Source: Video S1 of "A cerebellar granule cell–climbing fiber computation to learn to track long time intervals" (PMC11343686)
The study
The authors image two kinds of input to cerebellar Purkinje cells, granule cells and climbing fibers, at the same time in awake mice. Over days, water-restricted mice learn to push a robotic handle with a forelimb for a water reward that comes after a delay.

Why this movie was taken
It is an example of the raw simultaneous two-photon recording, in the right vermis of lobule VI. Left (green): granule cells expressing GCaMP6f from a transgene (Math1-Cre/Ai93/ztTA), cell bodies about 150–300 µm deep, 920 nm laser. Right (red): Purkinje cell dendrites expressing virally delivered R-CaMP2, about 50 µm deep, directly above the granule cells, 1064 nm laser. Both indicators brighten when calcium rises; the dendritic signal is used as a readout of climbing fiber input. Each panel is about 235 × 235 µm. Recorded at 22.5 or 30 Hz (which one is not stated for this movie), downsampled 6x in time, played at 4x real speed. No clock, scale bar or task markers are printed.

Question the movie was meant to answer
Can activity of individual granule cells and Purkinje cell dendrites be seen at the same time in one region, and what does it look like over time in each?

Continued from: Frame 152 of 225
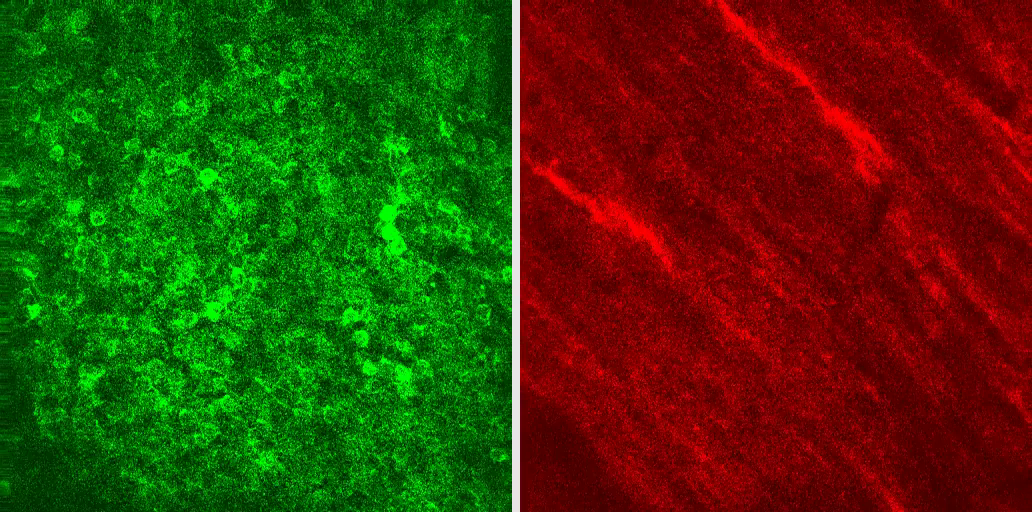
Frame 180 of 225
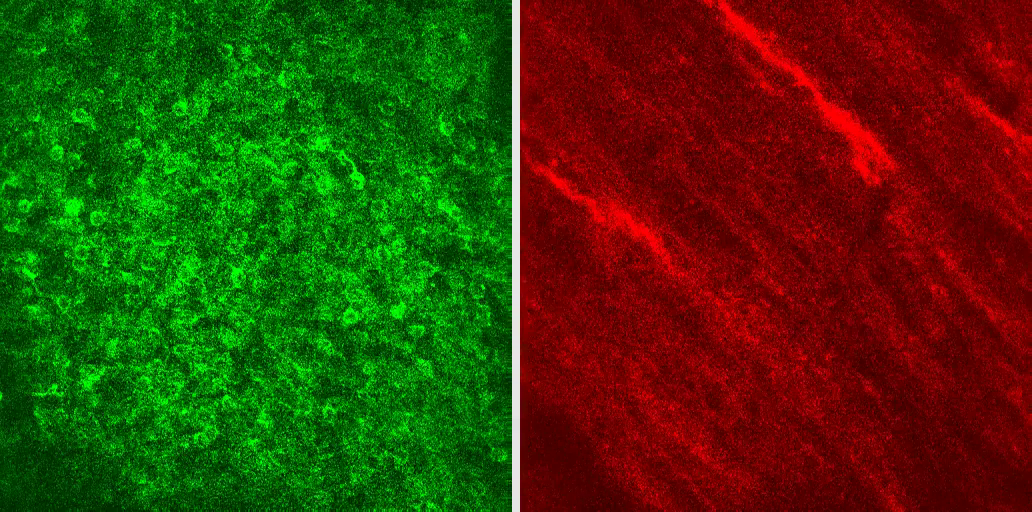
The scattered granule group switches off, on and off again before a long quiet, while climbing fibers keep recruiting Purkinje cells in the first part of these 6–7 s. The group fades about half a second in, and then two broad dendritic events follow about a second apart. In the first, R-CaMP2 rises along the lower strong dendrite, its in-line band and the upper strong dendrite; in the second, across more than half the field, strongest in the lower stripes. After each, within about half a second, the same granule cells light up together for about 0.4–0.5 s and fade. Repeated short bouts of shared mossy fiber drive, tied to the same trigger as the olivary input, would produce this, though nothing here identifies the trigger.

Then both layers become sparse and single cells stand out. The granule cell at the field edge with a long process flares again with branching processes, probably dendrites, and dims over about a second; around then the stripe beyond the upper strong dendrite brightens with few neighbors. No broad dendritic event occurs in the remaining 3 s or so. At the end another granule cell with a long, thin process and a few scattered somata brighten.

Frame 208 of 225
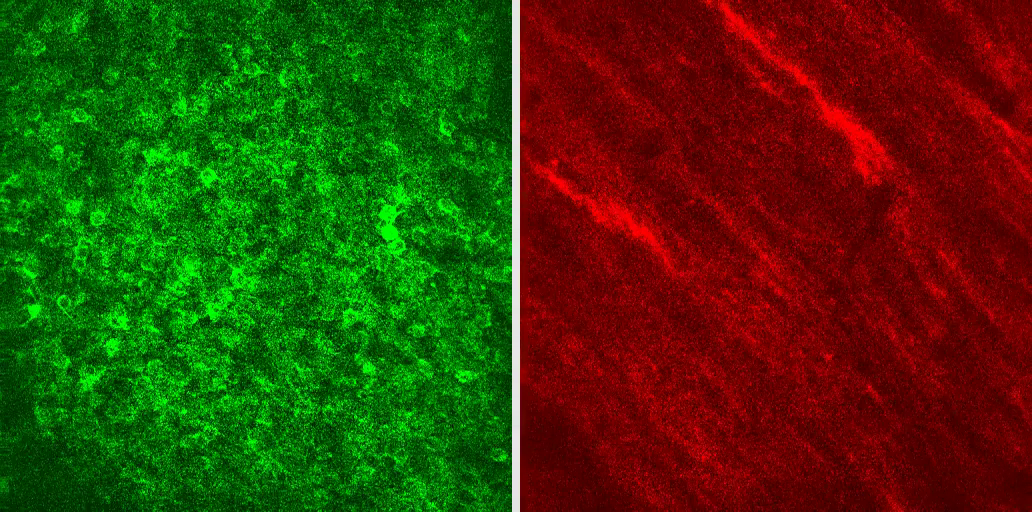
Climbing fibers return to broad recruitment in the second half of these 6–7 s, and the scattered granule group becomes active after it. At first R-CaMP2 rises mainly in the upper strong dendrite and the stripe beyond it, then modestly on both sides. About a second later more than half the field brightens at once. Within another second comes a double event: the lower strong dendrite, its in-line band and the stripes around them jump by about 20–30% while the upper strong dendrite barely changes, and two frames later the upper one joins, rising by about 20%. The dendrites then fall to a low, steady level. Such partial recruitment fits olivary groups that can fire separately or together.

Among granule cells, the one with the long process goes dim first. The cell that was filled at the start of the recording then holds its activity for about 2.5–3.5 s, lapses briefly, and is bright again through the double dendritic event. It fades as the tight cluster and a dozen scattered somata light up together, about 0.6–0.8 s after the last dendritic peak, and these stay bright to the end. So different mossy fiber inputs probably drive the lone cell and the group. The first broad dendritic event brought no granule bout, so the sequence is not obligatory.

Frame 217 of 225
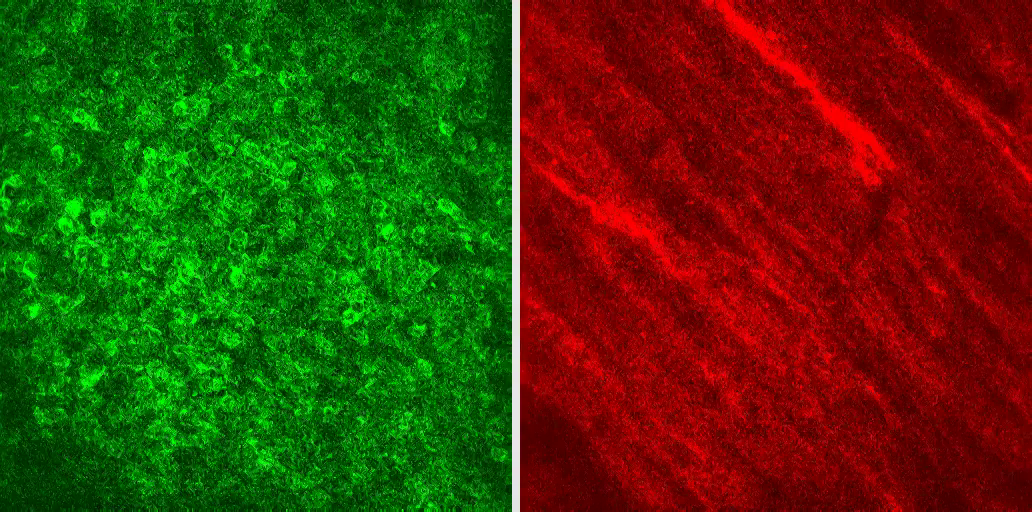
Climbing fibers are again recruiting Purkinje cells across the field, after a lull of about 1.5–2 s. During the lull only the upper strong dendrite, briefly, and later the stripe beyond it brighten clearly. Then, within the last movie frame, R-CaMP2 jumps by 15–20% along the lower stripes, both strong dendrites, the in-line band and the stripes between them, over about two-thirds of the field. Dark gaps between them persist, so near-synchronous olivary drive remains likelier than a gain change.

The granule group that was on when the interval opened winds down while the dendrites are already quiet, so its activity does not need ongoing climbing fiber input. The touching somata of its cluster decline unevenly: one drops out while its partner stays bright about half a second longer, then becomes a dim ring. Meanwhile two neighboring cells on the opposite side brighten, one briefly showing a process that is probably a dendrite, as expected if mossy fiber drive shifted between groups. At the dendritic peak the scattered group is still dark, and no comparable population-wide flare appears.

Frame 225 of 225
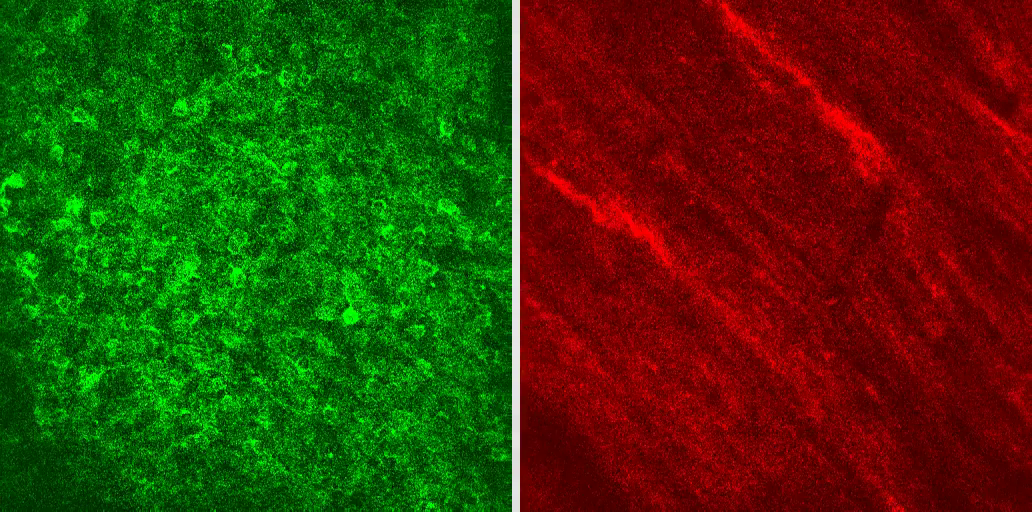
The Purkinje cells are clearing calcium from the broad climbing fiber event as the scattered granule group fires once more. R-CaMP2 stays high for one more movie frame, with the upper strong dendrite and the stripes between the two strong ones now brightest, then loses about two-thirds of its rise in the next. Apart from a small rise in the lower stripes and the upper strong dendrite, it stays low afterward. In the last frame the in-line band beyond the lower strong dendrite brightens again without a broad rise, probably as climbing fiber input reaches only a few cells.

As the shared event fades, the tight granule cluster and about a dozen scattered somata fill in together. They go dim one after another within about a second, leaving rings in place. The cell that was filled at the start of the recording then lights up with short processes, probably dendrites, and stays bright to the end as its processes fade. Different mossy fiber inputs probably drive the group and this cell, though brief edge streaks mean focus could affect weaker changes.

Overall, individual cells in both layers can be followed together: brief, shared dendritic events above; below, a recurring granule ensemble that often follows them, plus cells active on their own. Without task markers, neither can be tied to push or reward.

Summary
Granule cells relay mossy fiber input to Purkinje dendrites through parallel fibers, while climbing fibers from the inferior olive evoke large dendritic calcium rises. Over about 45–60 s, the layers behaved differently. Times are ranges because the recording rate is unknown.

Purkinje dendrites brightened together often: about two dozen rises each covered at least a third of the field. The broadest, over half to four-fifths of it, came at frames 9, 40, 95, 128, 138, 148, 160, 196, 202 and 217 (about 1.6–2, 8–10, 19–25, 25–34, 27–37, 29–39, 32–42, 39–52, 40–54 and 43–58 s). Most rose largely within one movie frame and lost about half or more of the signal in the next one or two, as expected from near-synchronous climbing fiber spikes followed by clearance and indicator decay. Two dendrites stayed bright throughout, probably from high expression.

Granule cells did two things. A scattered ensemble, spread over about 200 µm, switched on together again and again, mostly for 0.5–3 s (frames 20–25, 31–33, 62–64, 106–115, 125–134, 149–163 with gaps, 205–210 and 219–221). Other cells were active alone, some for 3 s or more, mostly while the ensemble was silent.

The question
The movie answers this clearly for simultaneous visibility and partly for the time course. Frame 1 shows ring-shaped granule somata and parallel dendritic stripes together. Frames 9–11 and 138–140 show brief, shared dendritic transients while only a few granule cells change. Frames 106–115 show the granule ensemble on while the dendrites are mostly near baseline; frames 148–152 show both layers active, the granule bout outlasting the dendritic event. Frames 81–92 show prolonged single-cell granule activity.

Not every stripe can be assigned to one Purkinje cell. Temporal averaging and indicator kinetics hide spike timing, and small dendritic signals can also have a source other than climbing fibers [PMC4158287]. Movement may affect weaker changes, but the ensemble bouts brighten many cells and dim almost none, which argues against focus. Without task markers, neither signal can be tied to pushing or reward.

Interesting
1. Granule ensemble bouts tend to start just after dendritic events: 8 of 10 onsets came 0–3 movie frames after a broad rise, against about 4 expected by chance. Yet 16 of 24 rises, including those at frames 9, 40 and 138, had no bout onset in that window. A shared behavioral trigger is plausible; in other work, locomotion raised both granule activity and Purkinje co-activation [PMC3411825]. Recurrence: sure; timing link: moderately sure; cause: unsure. Test with behavior tracking and mossy fiber imaging over many repeats.

2. Climbing fiber events can be regional. At frames 20–22 and 200–201 the lower dendrites rise by up to 25–30% while the upper strong dendrite, about 100 µm across the stripes, barely changes; at 128–129 the upper one rises most. At 138, 148 and 217 both join. This could reflect olivary groups that sometimes combine. Moderately sure. Map event correlations against zebrin bands, then perturb olivary coupling.

3. Some granule cells are active when the ensemble is not. One cell at the field edge was bright in about 41 frames, only one of them during an ensemble bout, although bouts fill a fifth of the movie. Different mossy fiber inputs or Golgi cell inhibition could separate them. Low to moderate confidence, from few episodes. Test with longer recordings and Golgi cell silencing.

